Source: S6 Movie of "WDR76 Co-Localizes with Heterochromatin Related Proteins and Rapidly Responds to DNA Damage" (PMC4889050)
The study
The authors examine the human protein WDR76, a poorly characterised protein, by identifying the proteins that co-purify with it and by filming tagged proteins in live human HEK293 cells whose DNA is damaged locally with a laser.

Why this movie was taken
It belongs to a set comparing WDR76 with the HP1-family heterochromatin proteins CBX1, CBX3 and CBX5; this one is CBX1. The cells stably express Halo-WDR76 (TMRDirect ligand, red, left panel) and transiently express CLIP-CBX1 (CLIP-Cell 505 ligand, green, middle panel); the right panel is the merge. Hoechst was added to mark nuclei and/or sensitise them to the laser, but is not displayed. Damage is made with a 405-nm laser in a 1 x 9 µm stripe centred in the nucleus, for about 5 s; cells in one field are not necessarily hit at the same time. Spinning disk microscope, 40x objective, one image per second; printed clock 0 to 70 s. Scale bar 5 µm.

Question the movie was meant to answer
How are WDR76 and CBX1 distributed in the nucleus, does either distribution change after laser damage, and if so when, where and how do the two compare?

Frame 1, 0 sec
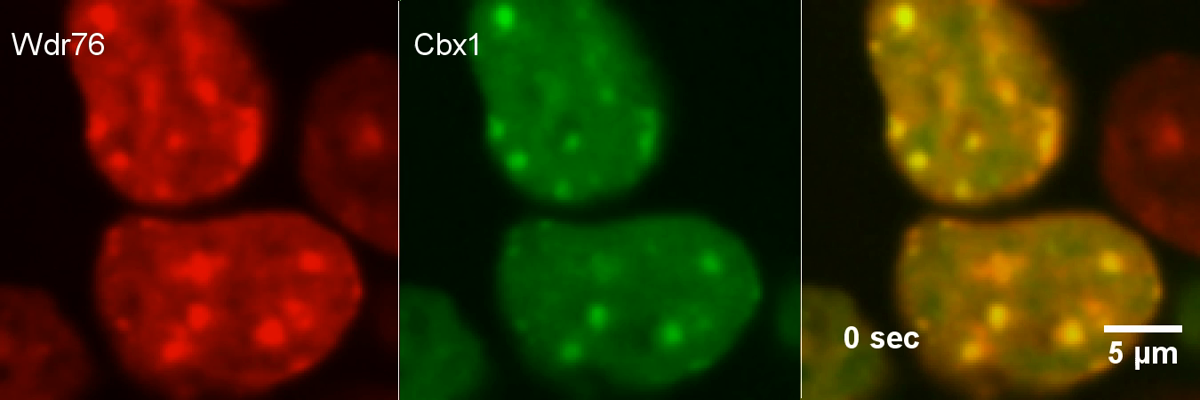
These HEK293 nuclei carry two tagged chromatin-associated proteins. CBX1 (HP1β) is known to bind H3K9-methylated histone tails through its chromodomain and to dimerise through its chromoshadow domain, which recruits partners to heterochromatin; its molecules exchange within seconds, so its foci are dynamic equilibria. WDR76 is a poorly characterised WD-repeat protein, probably a scaffold for protein contacts. The laser will break and otherwise lesion DNA in a narrow stripe, testing whether either protein is drawn to or released from damaged chromatin, and whether they move together.

At 0 s both proteins are nuclear, each with a diffuse nucleoplasmic pool plus concentrated foci, and no stripe-shaped enrichment or loss is visible in either. Most CBX1 foci, inside the nucleus and along its edge, coincide with WDR76 foci, so WDR76 probably shares these heterochromatic domains, though co-localisation does not prove binding. The overlap is partial: WDR76 also gathers in irregular interior patches where CBX1 is only weakly enriched, possibly at or around nucleoli, which are not marked here. A neighbouring nucleus with WDR76 but almost no CLIP-CBX1, as expected from transient expression, still has a WDR76 focus, so such foci do not require the tagged CBX1; endogenous HP1 proteins could still contribute.

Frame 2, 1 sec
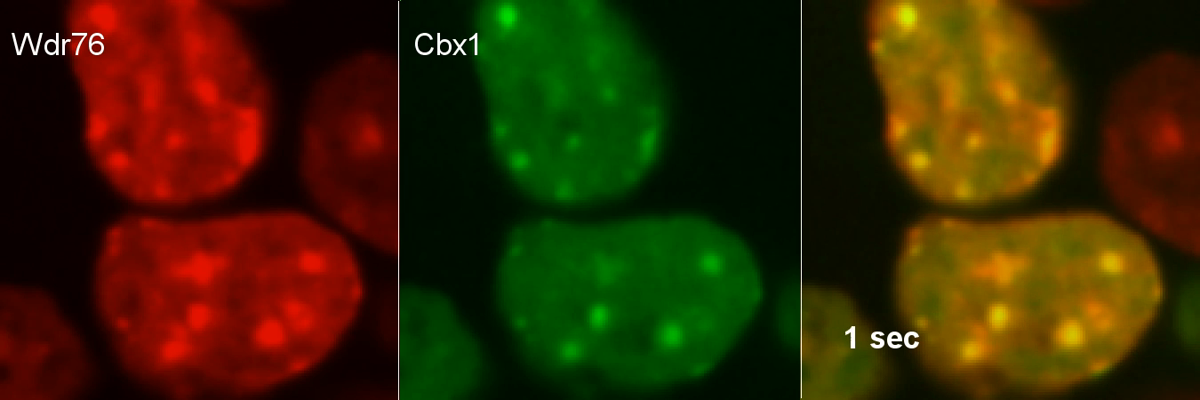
The laser has probably just reached the upper nucleus: CBX1 drops there within this one second, while the lower nucleus does not change. The loss is deepest in a straight band across the middle, where CBX1 falls by about a fifth. It is only about 5% far from the band, and the foci dim but stay in place. Damage light confined to a strip would do this by bleaching the CLIP dye. HP1 proteins recover within seconds after bleaching in other cells (PMC2701926), so exchange through the strip could spread the loss over the nucleus. Some true release from damaged chromatin is possible, but dimming alone cannot separate the two.

WDR76 has not yet changed in either nucleus. The two proteins are imaged as separate channels, so WDR76 may simply not have been recorded after the exposure yet; this one-second difference is not evidence that CBX1 reacts first. The WDR76-rich patches with little CBX1 persist.

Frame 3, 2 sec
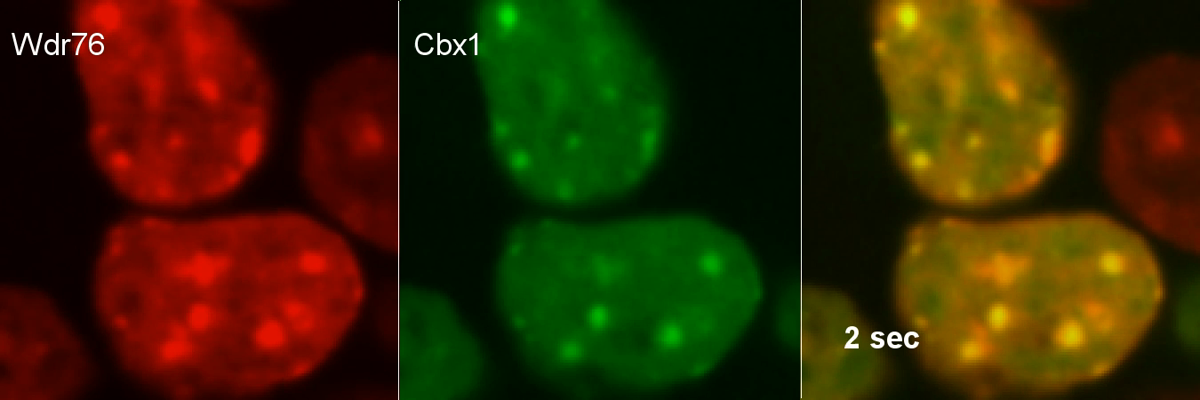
WDR76 now shows the laser exposure too. In the upper nucleus it falls by more than a quarter in a straight band across the middle, in the same place where CBX1 dropped a second earlier. WDR76 foci caught in the band, including one on the nuclear edge, lose much of their signal, and the large patch on the opposite edge loses the part inside the band and so looks more compact. WDR76 well away from the band falls only slightly. Bleaching of the dye by the damage laser is the likeliest cause; fast displacement from chromatin in the strip would look the same.

CBX1 has already begun to refill the strip, as expected if unbleached molecules exchange in from the rest of the nucleus. Its foci remain, so the heterochromatic sites are still occupied. The lower nucleus has not been hit: it keeps its shared foci and its WDR76-rich patches essentially unchanged.

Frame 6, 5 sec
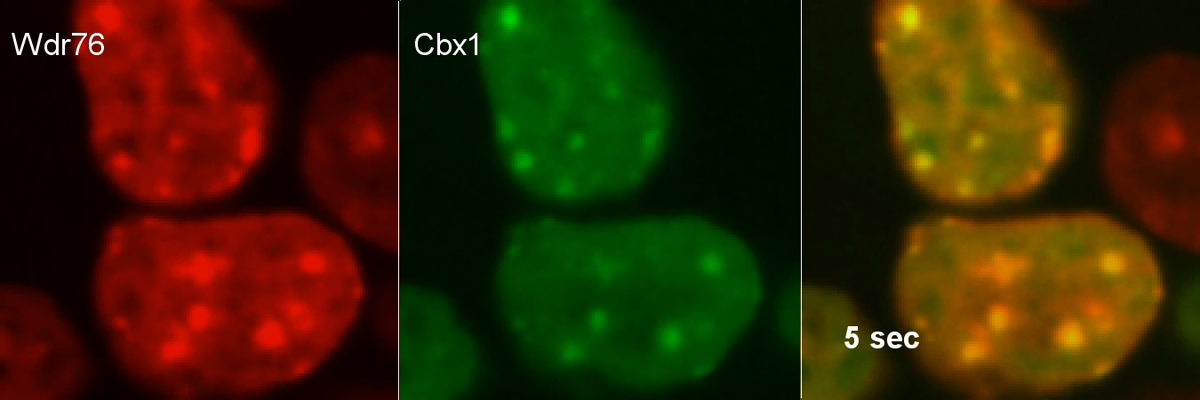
WDR76 is now loading onto the laser track of the upper nucleus. From its low at 2 s it climbs second by second along the exposed strip, overtaking the chromatin on either side by about 4 s and forming a thin, straight band by 5 s. A bleached strip refilling by exchange would only level with its surroundings, so the excess means that WDR76 is binding to damaged chromatin. CBX1 also refills the strip, but by 5 s it is only level with its flanks.

In the lower nucleus, CBX1 holds steady through 4 s, then drops abruptly by 5 s. It loses about a quarter of its signal in a band across the middle and about 7% near the nuclear edge; the foci dim but stay in place, and WDR76 keeps its pattern. This repeats what the upper nucleus did at 1 s, so the laser has probably reached this nucleus about four seconds later. Bleaching of the CLIP dye with exchange through the strip could explain most of the drop. Some true release from chromatin is possible, but dimming alone cannot show it.

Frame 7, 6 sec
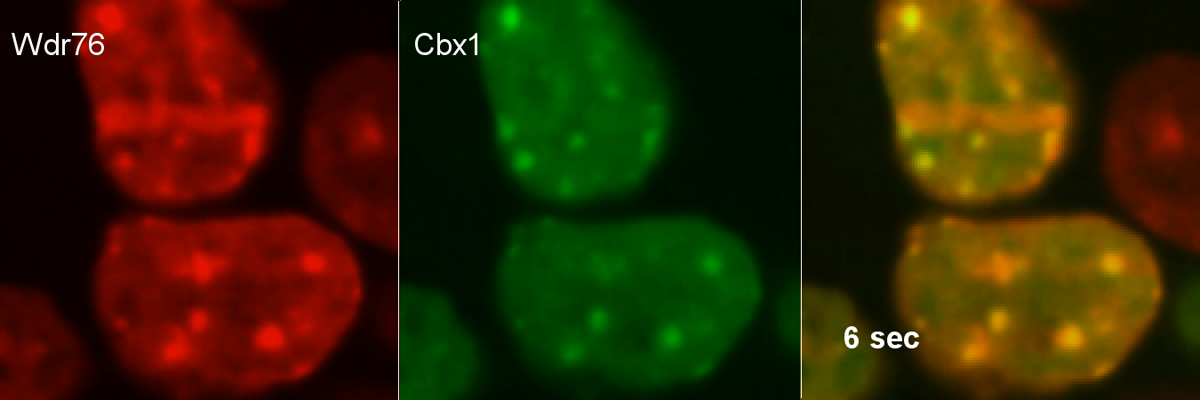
WDR76 is now clearly accumulating on the laser track in the upper nucleus, where the faint band has become a continuous stripe from one nuclear edge to the other. The step looks sudden, but this channel seems to refresh unevenly in the video, so the true gain was probably smoother. At the same time WDR76 thins in the nucleoplasm beside the stripe, and nearby foci weaken. This fits mobile molecules, including some exchanging off heterochromatin, being captured on damaged chromatin; no new protein could be made this fast. Some bleaching could add to the dimming, but not to the gain in the stripe.

CBX1 in this nucleus stays level across the track and keeps its foci, so WDR76 recruitment does not require a matching, visible build-up of CBX1.

In the lower nucleus, WDR76 drops sharply, by more than a quarter, in a band across the middle, one second after CBX1 fell there; its foci persist. This is the same order as in the upper nucleus at 1 and 2 s, so it probably marks the laser exposure, by bleaching or rapid displacement. CBX1 has begun to refill its own dimmed strip.

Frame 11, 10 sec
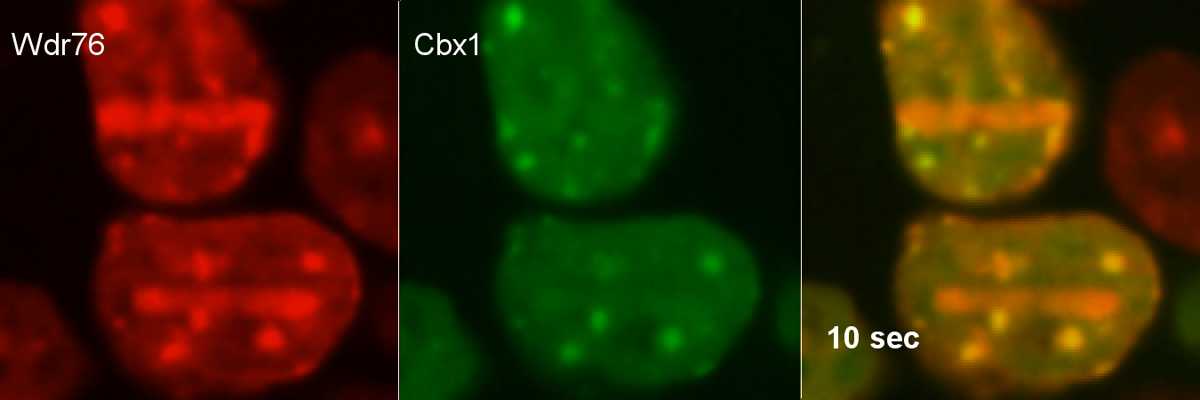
WDR76 is now recruited in the lower nucleus too, repeating the response of the upper one after about the same delay. It climbs in its dimmed middle from 7 s, shows as a faint trace by 7–8 s and is a straight stripe by 10 s; the last step looks sharp, but uneven refreshing of this channel probably exaggerates it. The stripe ends short of the nuclear edges, as expected for a laser track shorter than this nucleus. WDR76 binding has thus overtaken the loss caused by the exposure within about four seconds. The stripe is uneven, perhaps because damage or accessible chromatin varies along it.

In the upper nucleus, WDR76 keeps building on its track while nearby foci and nucleoplasm weaken further, consistent with mobile molecules being captured there.

CBX1 also starts to gather on the damage, very weakly. By 9–10 s its refilled strip is about 5% brighter than its flanks in the lower nucleus, where it had been slightly dimmer before exposure, with a smaller excess in the upper one. Refilling after bleaching could level the strip but not lift it above its surroundings. CBX1 foci stay in place while this happens, so most CBX1 remains on heterochromatin and its response is far smaller than that of WDR76.

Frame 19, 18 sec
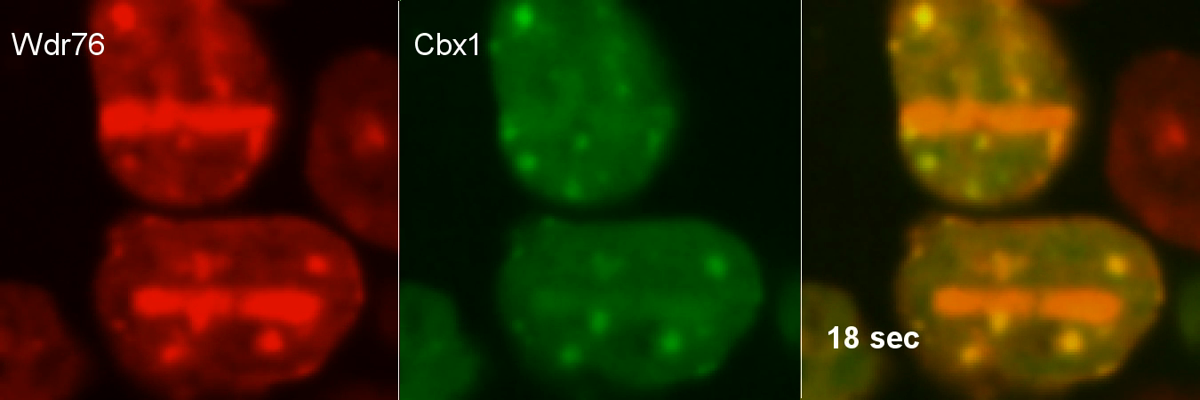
WDR76 keeps accumulating on damaged chromatin in both nuclei. In the lower nucleus the stripe brightens and thickens and its weak stretches partly fill in, though a gap remains near the middle. It hardly lengthens, so WDR76 is probably filling more sites within the original track rather than spreading along chromatin. Nucleoplasm and several foci fade further in both nuclei, by roughly a tenth in much of the lower nucleoplasm, while an unexposed neighbour keeps its WDR76. This fits a mobile pool being drawn down onto the damage rather than bleaching by imaging. The stripes reach the top of the display by about 18 s, so later gain could be missed.

CBX1 keeps building on the same track, slowly and weakly: by 18 s its line is about 14% above its flanks in the lower nucleus and about 5% in the upper one. Signal leaking from WDR76 is an unlikely cause, because a neighbouring nucleus with WDR76 but no CBX1 shows nothing in the CBX1 channel, even at its brightest WDR76 focus. In other cells HP1β accumulates at UVA-damaged chromatin (PMC4293114), so weak recruitment is the best reading. CBX1 foci stay in place while dimming slightly, so heterochromatin has not visibly dispersed.

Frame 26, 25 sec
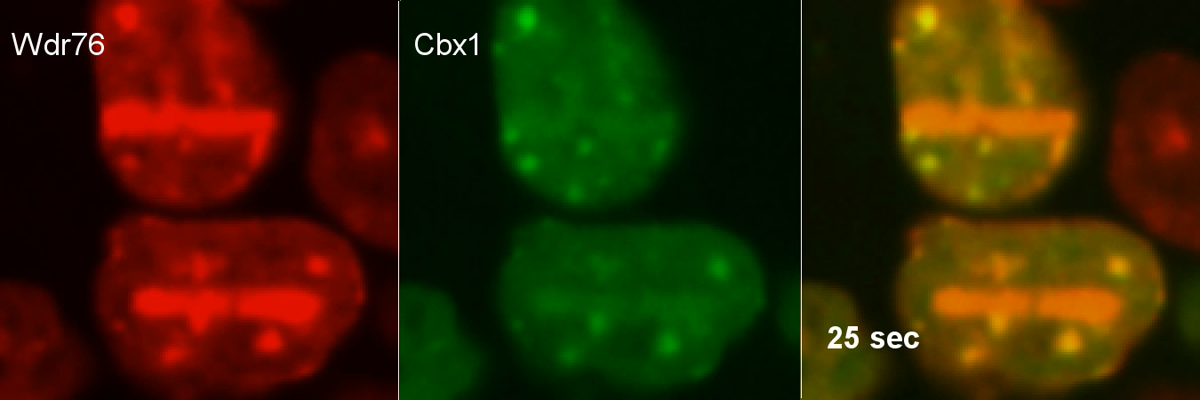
WDR76 has moved from rapid loading into a slow or near-steady phase: over these seven seconds both stripes keep their length and width, with no obvious further gain. Binding to damaged chromatin may now be nearly balanced by release, or the depleted mobile pool may be slowing further capture; the nucleoplasm has stopped fading, which fits either. The stripes are at the top of the display, so continued accumulation could be hidden. The gap in the lower nucleus's stripe stays in place, so it probably marks a local region with little damaged or accessible chromatin, rather than simply late filling. The stripes stay sharp, so WDR76 is not visibly spreading into neighbouring chromatin.

CBX1 continues to gain slightly on the damage, now about 16% above its flanks in the lower nucleus and about 6% in the upper one, where the line is faint but present. Its rise thus lags that of WDR76 and stays far smaller. CBX1 foci persist in both nuclei, so most heterochromatic binding sites stay occupied while WDR76 is concentrated on the damage.

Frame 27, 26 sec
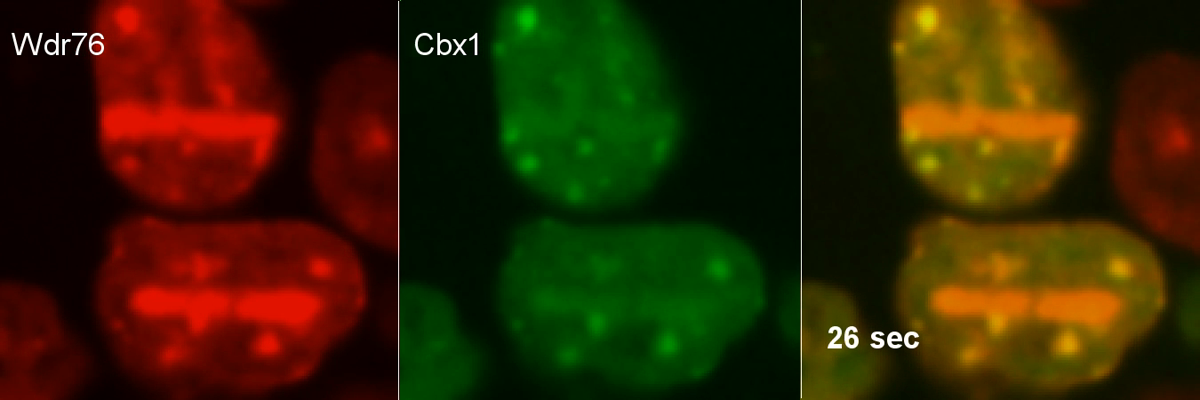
Neither protein visibly redistributes in this second. WDR76 stays concentrated on the damaged chromatin in both nuclei, with stripes of unchanged length and sharpness and the same gap in the lower one. This fits the slow or near-steady phase seen by 25 s, although one second is too short to establish a plateau and the nearly saturated stripes could hide a small gain. The upper nucleus's stripe and a nearby focus shift very slightly together, probably from small nuclear or chromatin movement rather than WDR76 spreading to new sites.

CBX1 keeps its foci and its faint line along the damage, clearer in the lower nucleus than in the upper one. CBX1 recruitment therefore remains far weaker than that of WDR76, and heterochromatin shows no sign of losing its CBX1 while WDR76 is held on the damage.

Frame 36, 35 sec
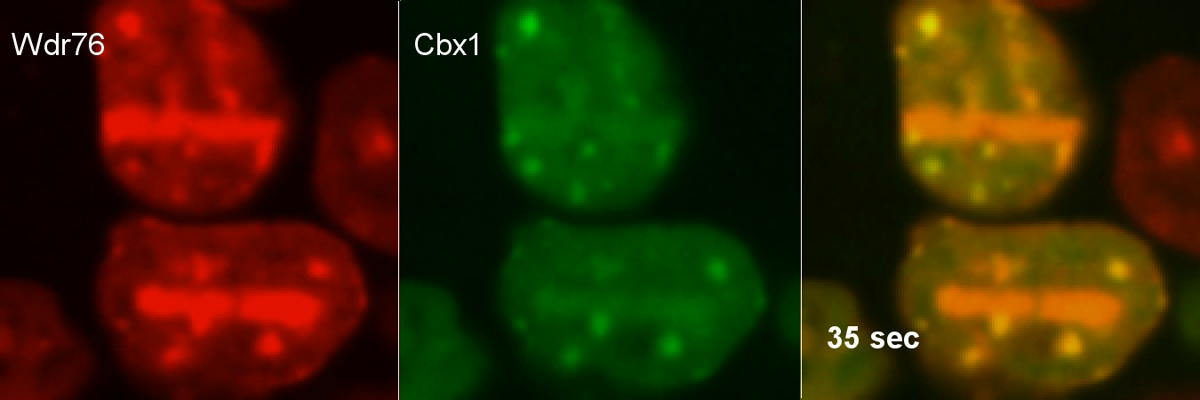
WDR76 holds its near-steady distribution for another nine seconds. Both stripes keep their length, sharpness and strength, and the lower one keeps its narrow gap, which strengthens the case for a plateau, although near-saturation could still hide slow gain or exchange. WDR76 has not begun to leave the damage, so its binding sites there probably persist, with bound molecules either staying or being replaced as they release. It has not visibly refilled its weakened foci and nucleoplasm either. The upper nucleus drifts slightly toward the lower one and its stripe moves with its foci, while the unstriped neighbour stays still. This is therefore movement of that nucleus, not of the stage and not of WDR76 along chromatin.

CBX1 keeps its foci, and its line along the damage strengthens a little more, to nearly 20% above its flanks in the lower nucleus and about 9% in the upper one. CBX1 recruitment is therefore weak but still slowly growing while WDR76 looks steady.

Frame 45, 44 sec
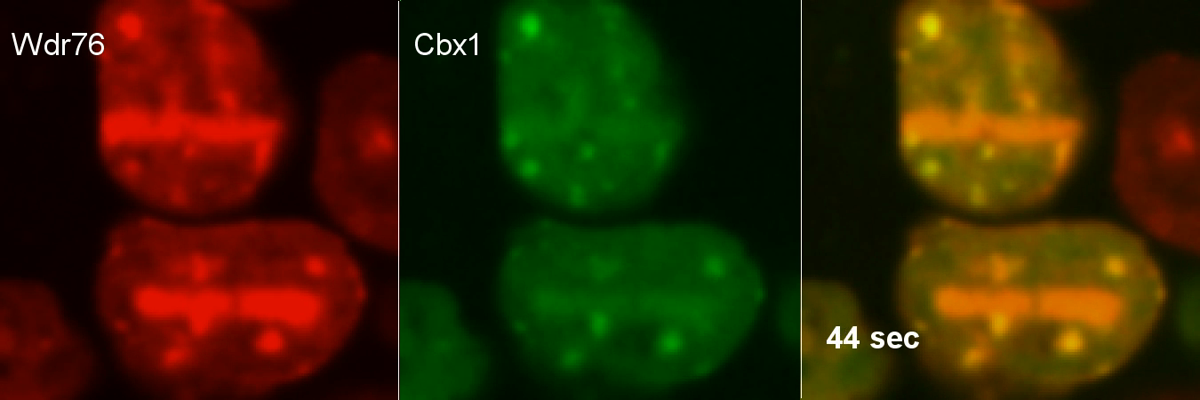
WDR76 stays bound to the damaged chromatin in both nuclei, but its stripe in the upper nucleus may be starting to weaken. The part toward the narrow edge patch becomes slightly thinner and less uniform from about 40 s, and the patch itself dims a little, while the lower nucleus's stripe keeps its length, strength and gap. This nucleus responded first, so early release outpacing capture is possible. Bleaching or a small focus shift could explain it equally well, particularly as faint foci below the stripe become slightly more distinct. The WDR76 nucleoplasmic pool does not clearly refill, so net release is unproven.

CBX1 keeps its foci in both nuclei and its weak line along the damage, about 20% above its flanks in the lower nucleus and about 10% in the upper one, little changed since 35 s. Heterochromatin therefore still holds CBX1 about 40 s after the exposures, and the small extra CBX1 on the damage does not fall with the slight WDR76 thinning in the upper stripe.

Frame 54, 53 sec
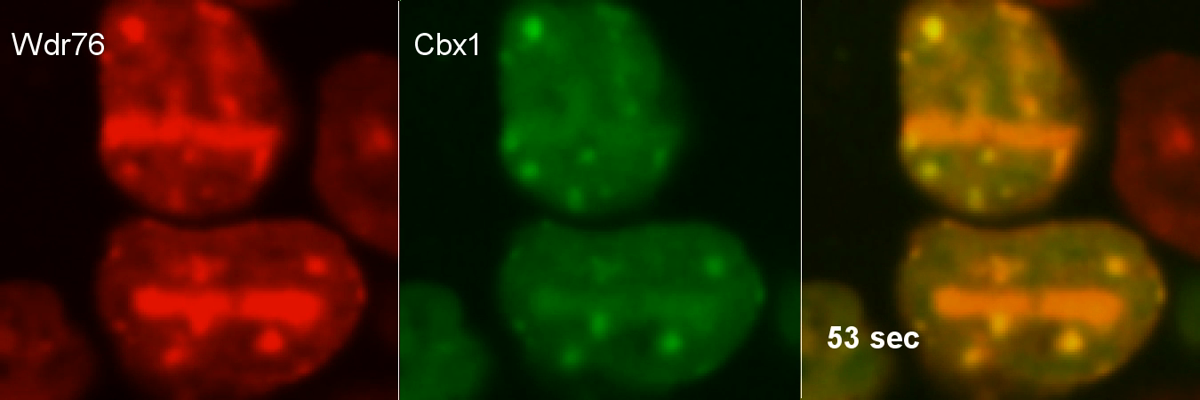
WDR76 remains held on the damaged chromatin in both nuclei, so the near-steady phase continues nearly 50 s after the stripe first appeared. In the lower nucleus it keeps the same length, strength and gap, with no sign of net release.

In the upper nucleus the half of the stripe toward the narrow edge patch becomes marginally thinner and tilts a little more relative to the other half, and the patch dims slightly. The tilt probably reflects small local chromatin movement or nuclear deformation carrying bound WDR76 along. The thinning is no more than a weak continuation of that noted at 44 s; slow release, bleaching and a focus change remain possible, and the nucleoplasmic pool still does not visibly refill.

CBX1 keeps its heterochromatic foci and the same weak line along the damage, still about 20% above its flanks in the lower nucleus and about 10% in the upper one. Its late recruitment has therefore nearly levelled off while WDR76 persists.

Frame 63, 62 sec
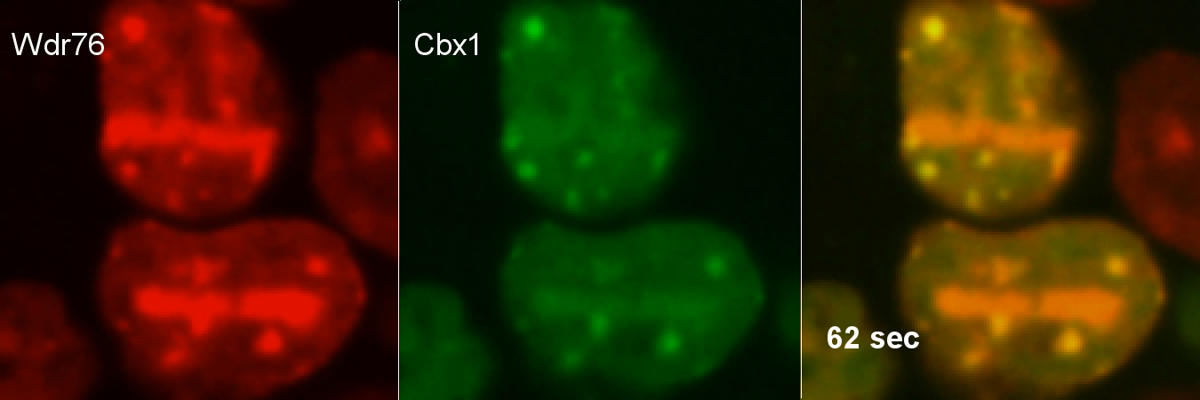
WDR76 stays on the damaged chromatin of both nuclei with no net release, nearly a minute after its first visible recruitment. The lower nucleus's stripe keeps its length, strength and gap, which fits lasting binding sites, although near-saturation could still hide slow turnover.

In the upper nucleus, the narrow edge patch and several foci below the stripe become slightly sharper and brighter, while the stripe hardly thins further. CBX1 foci in the same part of the nucleus also look crisper, so a small change in focus or nuclear tilt probably contributes. One focus gains proportionally somewhat more WDR76 than CBX1, so a slight return of WDR76 to heterochromatin is not excluded. The sharpening weakens the early-release explanation for the thinning stripe, since focus alone could cause both. The slight offset between the two halves of the stripe persists, as expected if bound WDR76 moves with its chromatin.

CBX1 otherwise keeps its foci and its weak line along the damage in both nuclei, stronger in the lower one and little changed since 53 s.

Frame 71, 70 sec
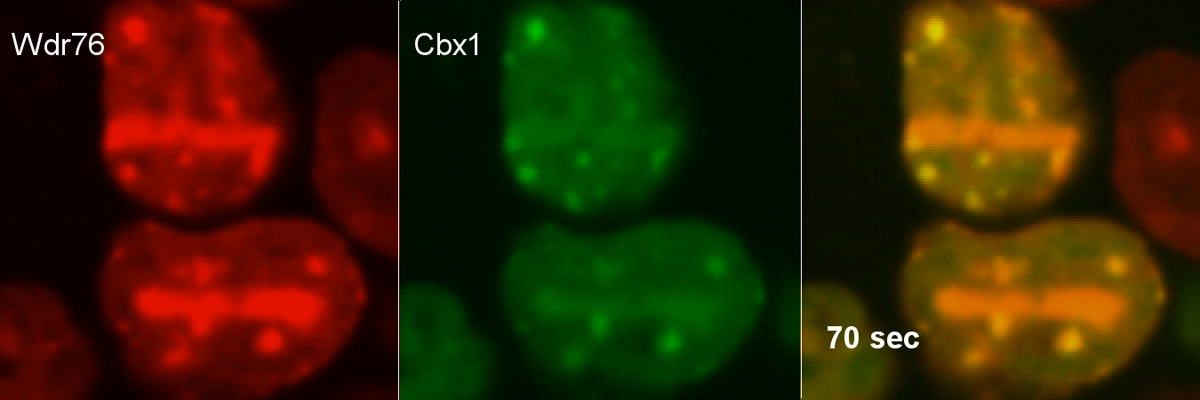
WDR76 remains concentrated on the damaged chromatin of both nuclei to the end of the movie, over a minute after recruitment began, with no visible net release. In the upper nucleus the stripe, its slightly offset halves and the narrow edge patch are essentially unchanged, so the thinning suspected at 44 and 53 s has not continued. In the lower nucleus the gap in the stripe is still present; it is slightly shallower than at 62 s but much as it was at 35 s, so this is a small fluctuation rather than late filling.

CBX1 keeps its heterochromatic foci and a weak line along the damage, ending about 20% above its flanks in the lower nucleus and about 10% in the upper one. WDR76 therefore shares foci with CBX1 before damage, but within seconds is captured strongly on the laser track, while CBX1 joins it there only slightly and later and mostly stays on heterochromatin. Their co-localisation probably reflects a shared chromatin environment or a reversible association rather than one fixed complex.

